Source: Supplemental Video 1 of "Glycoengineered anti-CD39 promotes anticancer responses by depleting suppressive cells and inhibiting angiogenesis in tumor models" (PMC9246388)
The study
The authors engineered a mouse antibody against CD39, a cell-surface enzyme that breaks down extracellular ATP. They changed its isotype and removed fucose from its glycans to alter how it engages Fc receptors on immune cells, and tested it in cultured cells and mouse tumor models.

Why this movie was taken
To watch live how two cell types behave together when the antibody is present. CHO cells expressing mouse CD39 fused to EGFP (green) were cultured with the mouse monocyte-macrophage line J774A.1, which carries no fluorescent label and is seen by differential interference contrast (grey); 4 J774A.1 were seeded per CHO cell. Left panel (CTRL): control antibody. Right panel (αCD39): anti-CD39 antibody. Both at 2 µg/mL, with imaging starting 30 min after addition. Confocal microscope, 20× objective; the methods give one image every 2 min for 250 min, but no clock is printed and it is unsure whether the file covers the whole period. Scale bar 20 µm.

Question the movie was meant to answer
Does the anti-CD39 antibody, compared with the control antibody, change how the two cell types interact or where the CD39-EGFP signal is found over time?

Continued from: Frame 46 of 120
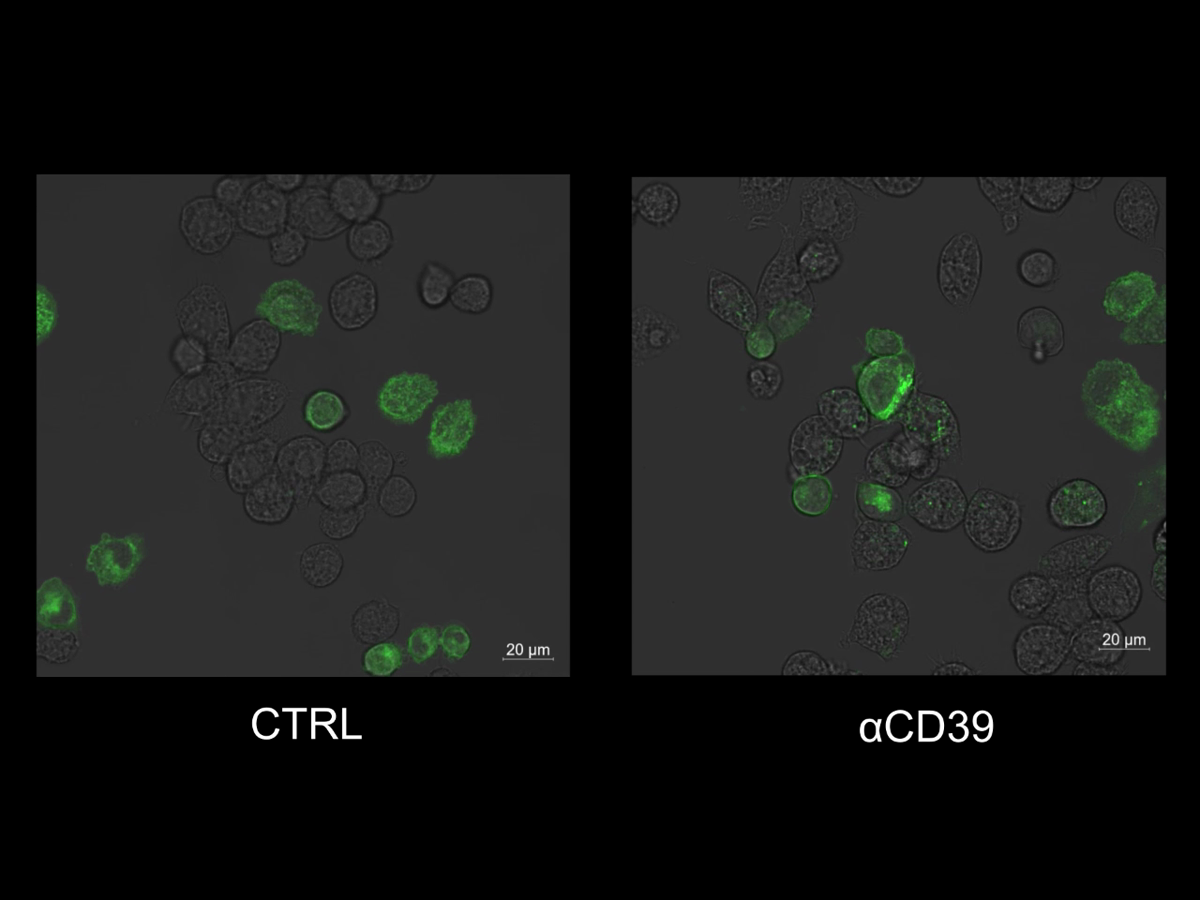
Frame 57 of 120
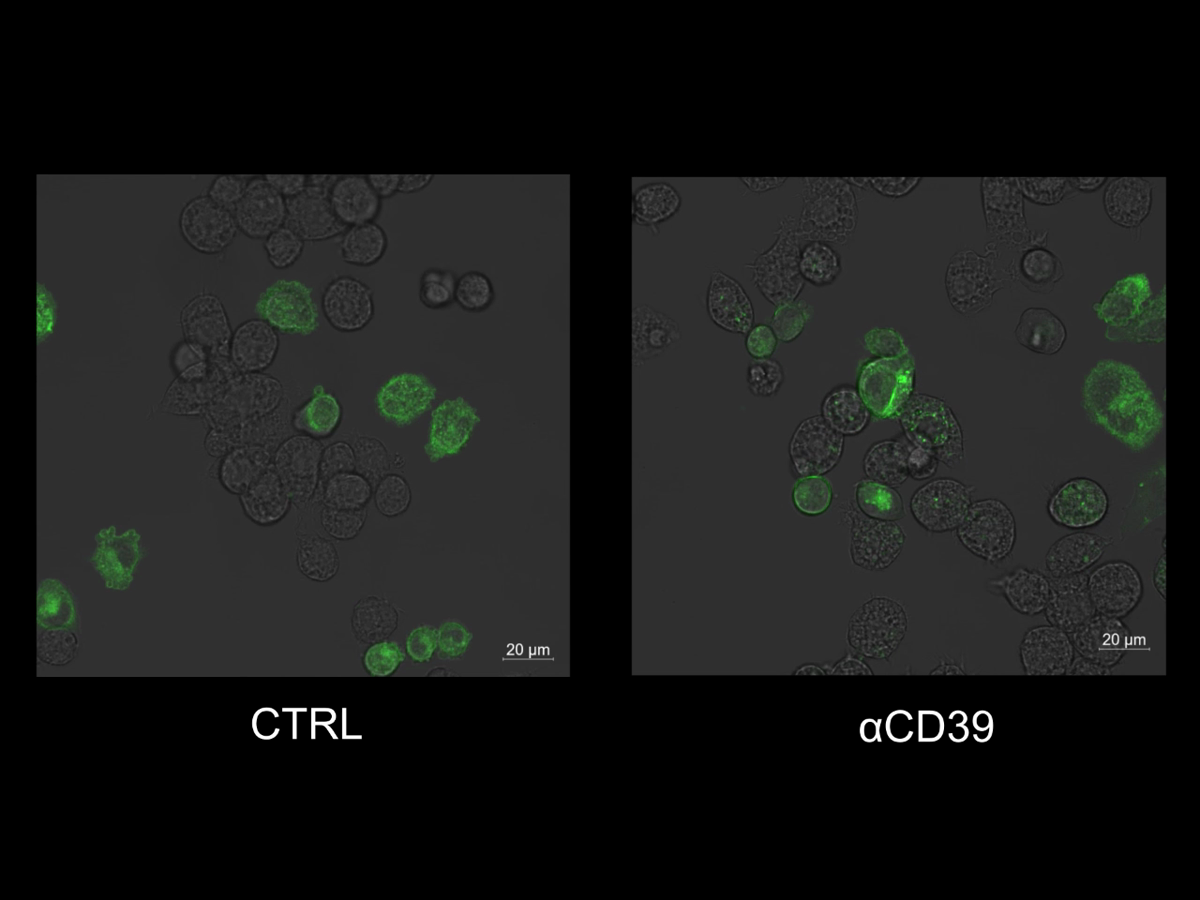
With anti-CD39, the macrophage on the dimmer cell of the small CHO pair begins to let go. It has drawn back to a narrow contact, leaving the CHO cell rounder, blebbing and much smaller than before the macrophage arrived, with a bright CD39-EGFP arc beside the remaining attachment. The macrophage is still empty.

In the macrophage flanking the central CHO cell, clustered clumps give way to many separate round dots, partly encircling a darker central region, probably the nucleus, as expected for inward vesicle transport. Its dot count and signal are the highest so far, so loading has continued. The CHO cell's bright band resolves into a straight streak and a compact patch; the patch lies on the cell's flank beyond the macrophage's upper edge, so it is not all held at the contact, and membrane folding could contribute. The CHO cell stays whole. The macrophage pressed against the round CHO cell keeps dots gained soon after contact, and the brighter cap beneath it is now about twice the opposite rim.

With control antibody, the smooth CHO cell abruptly gains a labelled knob and a largely unlabelled bulge, either a bleb or an adjoining cell. Neighbouring macrophages remain essentially dark.

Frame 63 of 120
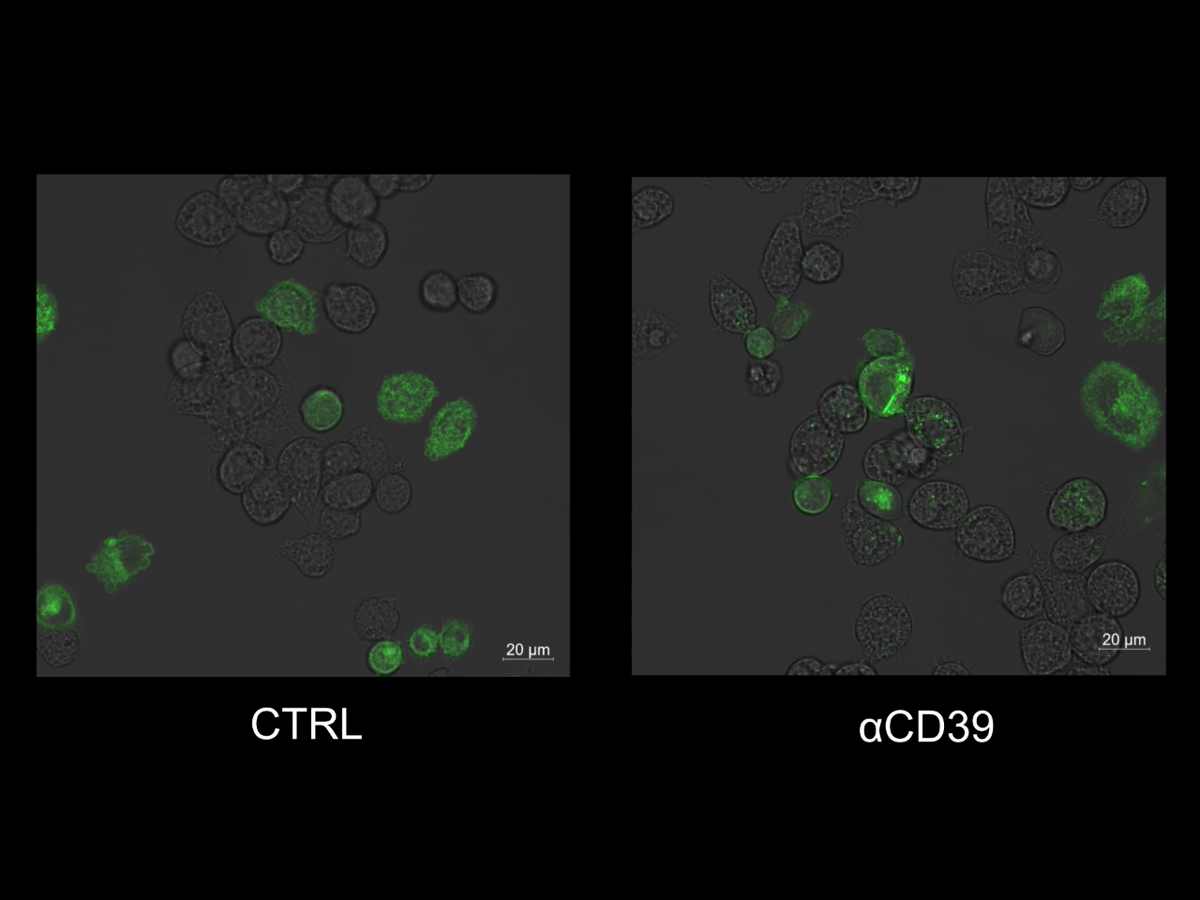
With anti-CD39, a CHO cell's membrane appears to be drawn out by a retreating macrophage. As the macrophage leaves the dimmer cell of the small CHO pair, the CHO edge rises into a bright CD39-EGFP peak that meets the macrophage's tapered tip. This is the shape expected when antibody-bridged membrane is pulled between cells, and the macrophage's cytoplasm is still almost free of signal.

The macrophage flanking the central CHO cell has rounded and drawn down, so its contact shrinks toward one end. The CHO cell's streak and bright patch remain, mostly away from the reduced contact, so this enrichment does not simply follow where the macrophage touches. The macrophage carries nearly twice the CD39-EGFP per area it had at the start, mostly as round dots around the probable nucleus, so it has made a net gain. The central CHO cell stays whole, and the isolated speckled cell keeps its cargo.

With control antibody, the CHO cell's knob and bulge are gone, leaving a smooth round cell, which favours a transient bleb. Another CHO cell spreads into a lobed margin and a macrophage pushes out a ruffle, yet macrophages stay dark apart from one persistent speck. Motility alone does not explain the transfer.

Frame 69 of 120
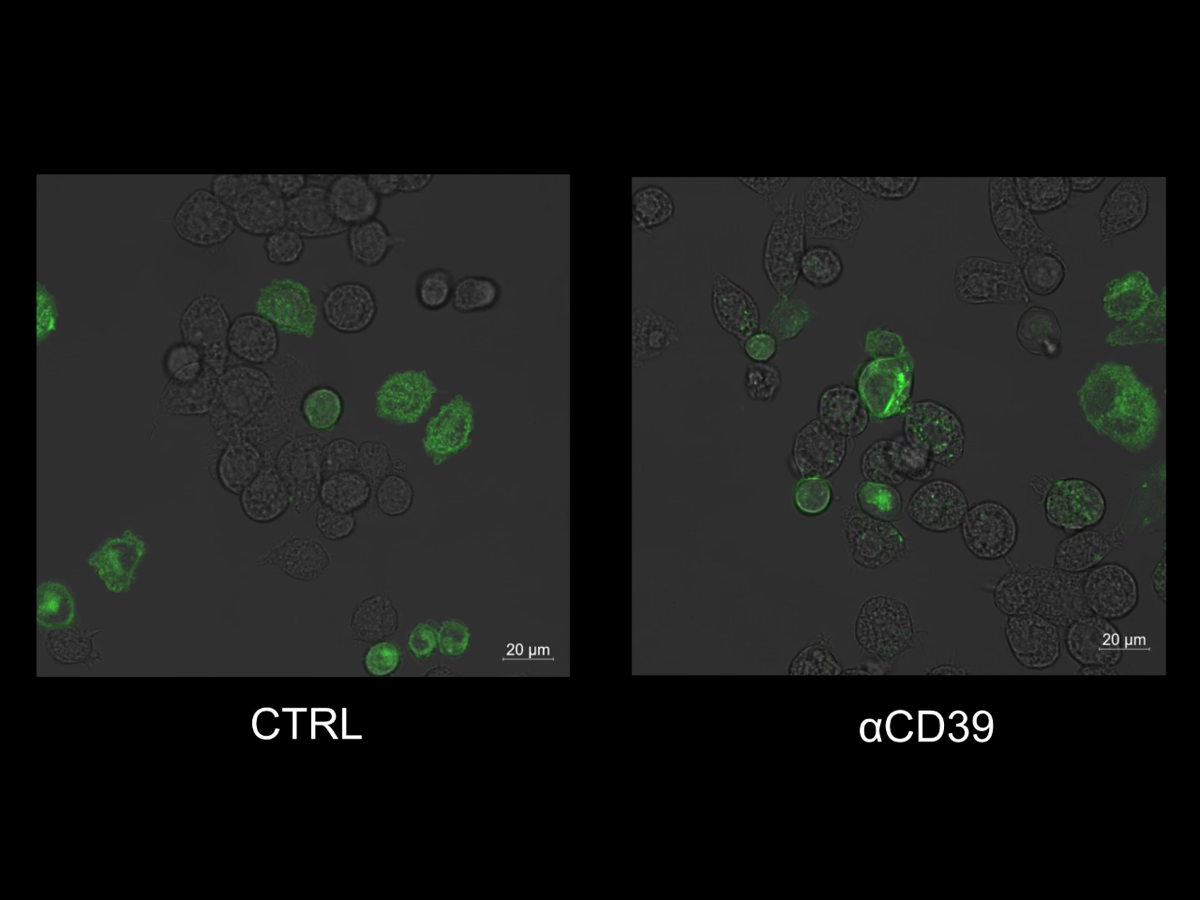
With anti-CD39, transfer becomes visible in a macrophage that started empty. The macrophage withdrawing from the dimmer cell of the small CHO pair now holds about three CD39-EGFP dots, the nearest just behind its tip, where a thinning labelled strand still joins it to the CHO cell. It had no detectable dots while spread on that cell. This places uptake at the moment of pulling away and fits nibbling of a drawn-out piece of membrane, although the cut itself is not seen.

The macrophage flanking the central CHO cell has rounded further and keeps its dots, but its contact has shrunk to a few CD39-EGFP beads at one end. The CHO cell's bright patch and streak persist along a flank the macrophage no longer covers. CD39 enrichment there therefore need not be maintained by Fcγ receptors; in rituximab-coated B cells, antigen also gathers at one pole without any macrophage (PMC3022012). The CHO cell stays whole.

The isolated speckled cell pushes out a ruffle yet keeps its dots, and the large CHO cell, with no macrophage visibly attached, remains strongly labelled.

With control antibody, a lobed CHO cell becomes compact and angular, and a macrophage flattens, but macrophages remain essentially dark.

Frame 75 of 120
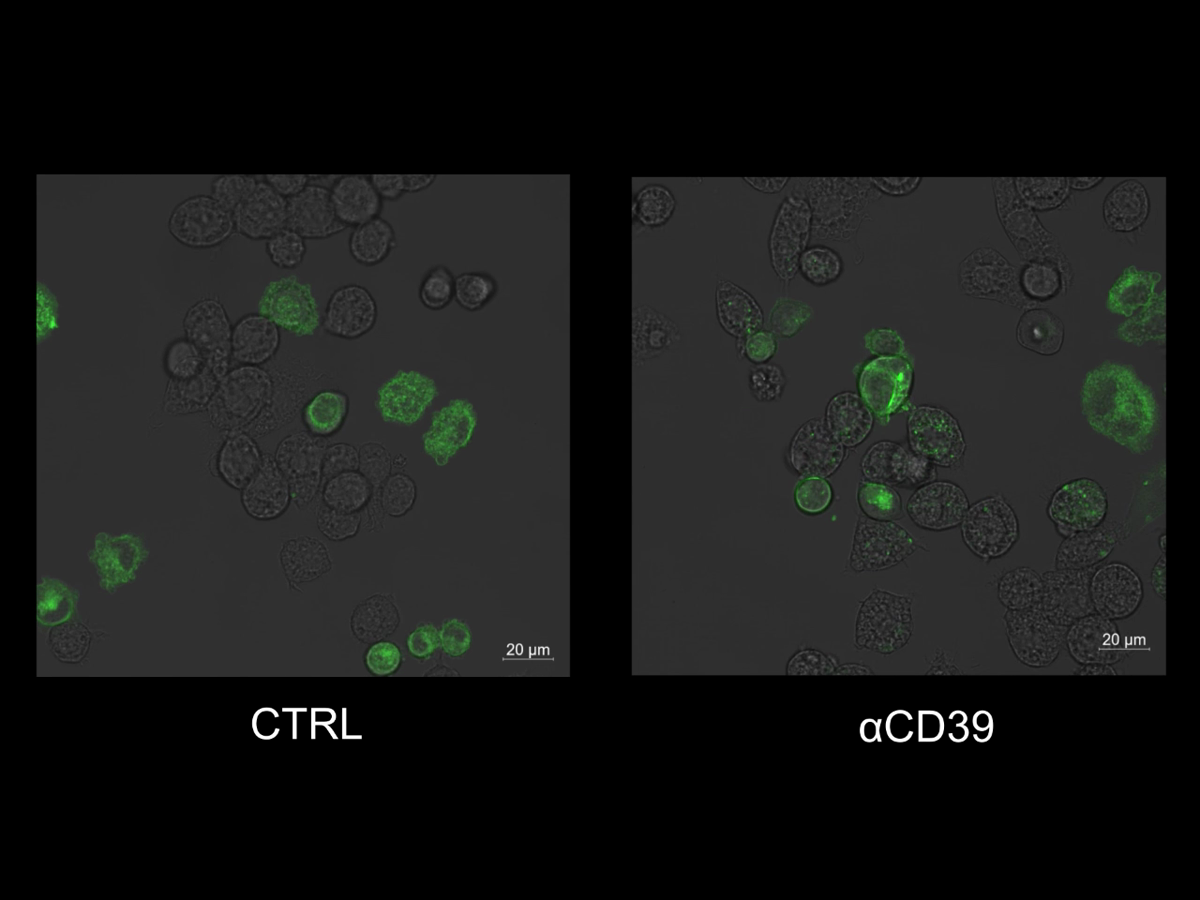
With anti-CD39, two macrophages are pulling away from their CHO cells. Beside the small CHO pair, the retreating macrophage has separated from the dimmer CHO cell except for thin unlabelled tethers, and it carries a CD39-EGFP dot near its trailing tip. Cargo gained at the contact has thus left with the macrophage, while the CHO cell stays whole but smaller.

At the central CHO cell, the flanking macrophage is round and nearly detached. A ragged cluster of CD39-EGFP beads at the CHO cell's lower tip spans the gap toward it, which fits membrane drawn out as the cells part, though the beads could be retraction remnants and none is seen entering. The thick band above has thinned into finer streaks below one bright patch. The macrophage's dots are smaller and more scattered, with no further gain.

A CD39-EGFP speck now lies outside any visible cell near the small round CHO cell, so shed membrane could supply some uptake. The macrophage below the small bright cell spreads into a triangle with several dots, and the isolated speckled cell keeps its cargo.

With control antibody, the smooth CHO cell becomes oval with a brighter inner ring, while macrophages stay essentially dark.

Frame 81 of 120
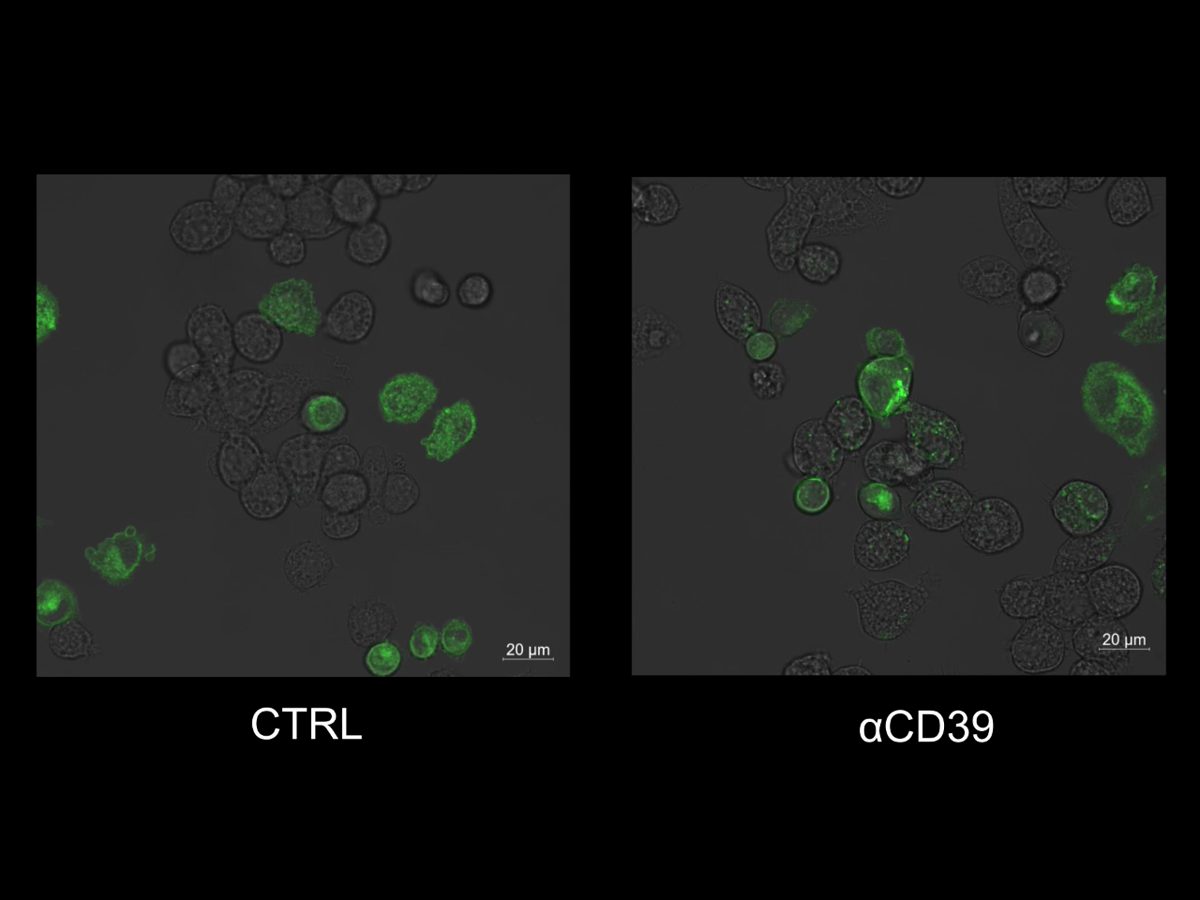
With anti-CD39, the flanking macrophage re-engages the central CHO cell after nearly letting go. It extends a pointed corner up to the ragged tip, while the CHO cell's fine streaks and separate patch condense into a thick, knotted CD39-EGFP clump beside it. This fits Fcγ receptors gripping antibody-bound CD39 under traction, though membrane folding could contribute. Whether the beads in the gap were captured or drawn back is unclear. The CHO cell stays whole.

The macrophage that left the small CHO pair is still joined to it by thin tethers, but its dots are no longer distinct; they may have moved out of the imaged plane or dimmed in acidic vesicles. The round CHO cell, held by another macrophage throughout, has shrunk from about 19 to 16 µm across while its contact cap stays bright, which fits membrane loss but also rounding up. The isolated speckled cell and the macrophage below the small bright cell keep their dots. A CHO cell with no visible macrophage contact also develops a bright marginal patch, so bright patches alone do not prove Fcγ receptor gathering.

With control antibody, a CHO cell extends small rounded, CD39-bearing protrusions, probably blebs, but macrophages stay essentially dark. Membrane protrusion alone produces no visible transfer.

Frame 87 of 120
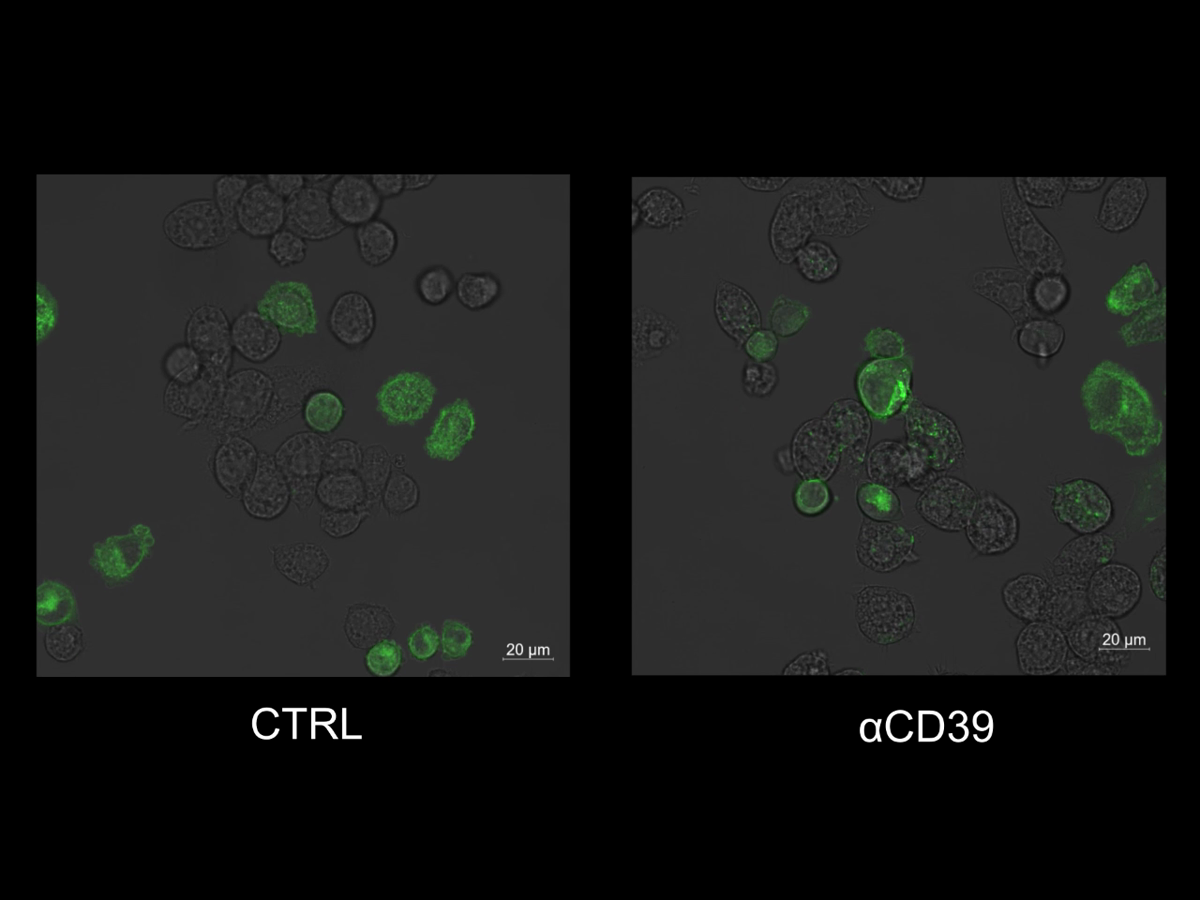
With anti-CD39, CD39 stays concentrated where the central CHO cell again meets its flanking macrophage. The knotted clump has drawn out along the flank, and a few CD39-EGFP beads sit in the narrow gap by the macrophage's pointed corner. This is where pieces would be expected to cross if Fcγ receptors pull on antibody-bound membrane, but none is seen entering and membrane folds could look similar. Inside that macrophage, some dots now line up as short, elongated clusters, probably endosomes grouping. The CHO cell stays whole. The macrophage on its other flank starts to extend a dot-bearing tail between the two small CHO cells.

The marginal patch on the CHO cell without visible macrophage contact has softened but persists, so CHO cells can hold CD39 in a bright patch without a macrophage for more than one image. The isolated speckled cell and the macrophage below the small bright cell both push out projections while retaining cargo.

With control antibody, the blebbing CHO cell withdraws most rounded protrusions into a compact lobe, and macrophages remain essentially dark.

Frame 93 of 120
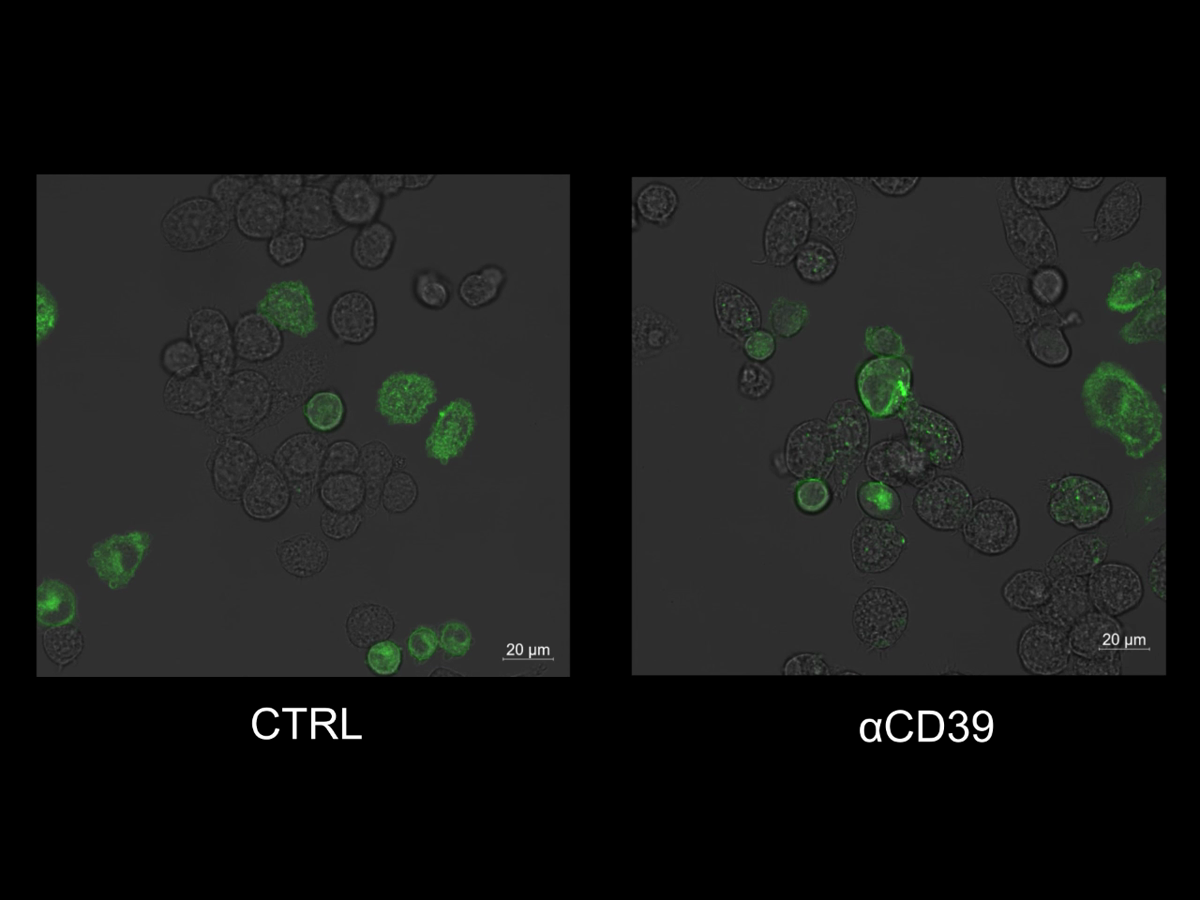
With anti-CD39, macrophages continue to carry captured CD39 while changing shape around largely intact CHO cells. The macrophage on the central CHO cell's other flank has stretched further down between the two small CHO cells, with many CD39-EGFP dots strung along its length. Endosomes probably moved with the extending cytoplasm, though thinning of the cell could also bring more of them into the imaged plane, so new uptake is not proven.

The main flanking macrophage has narrowed and keeps its corner at the contact, where the CHO cell's bright CD39 streak is shorter and beads still lie in the gap. This fits removal or redistribution of gathered CD39, but no piece is seen crossing. Its elongated clusters have separated into round dots, so that grouping was transient.

The isolated speckled cell becomes deeply lobed yet keeps its cargo. The macrophage pressed against the small round CHO cell still shows dots, and that CHO cell keeps its bright contact cap as it shrinks.

With control antibody, macrophages touching CHO cells stay essentially dark.

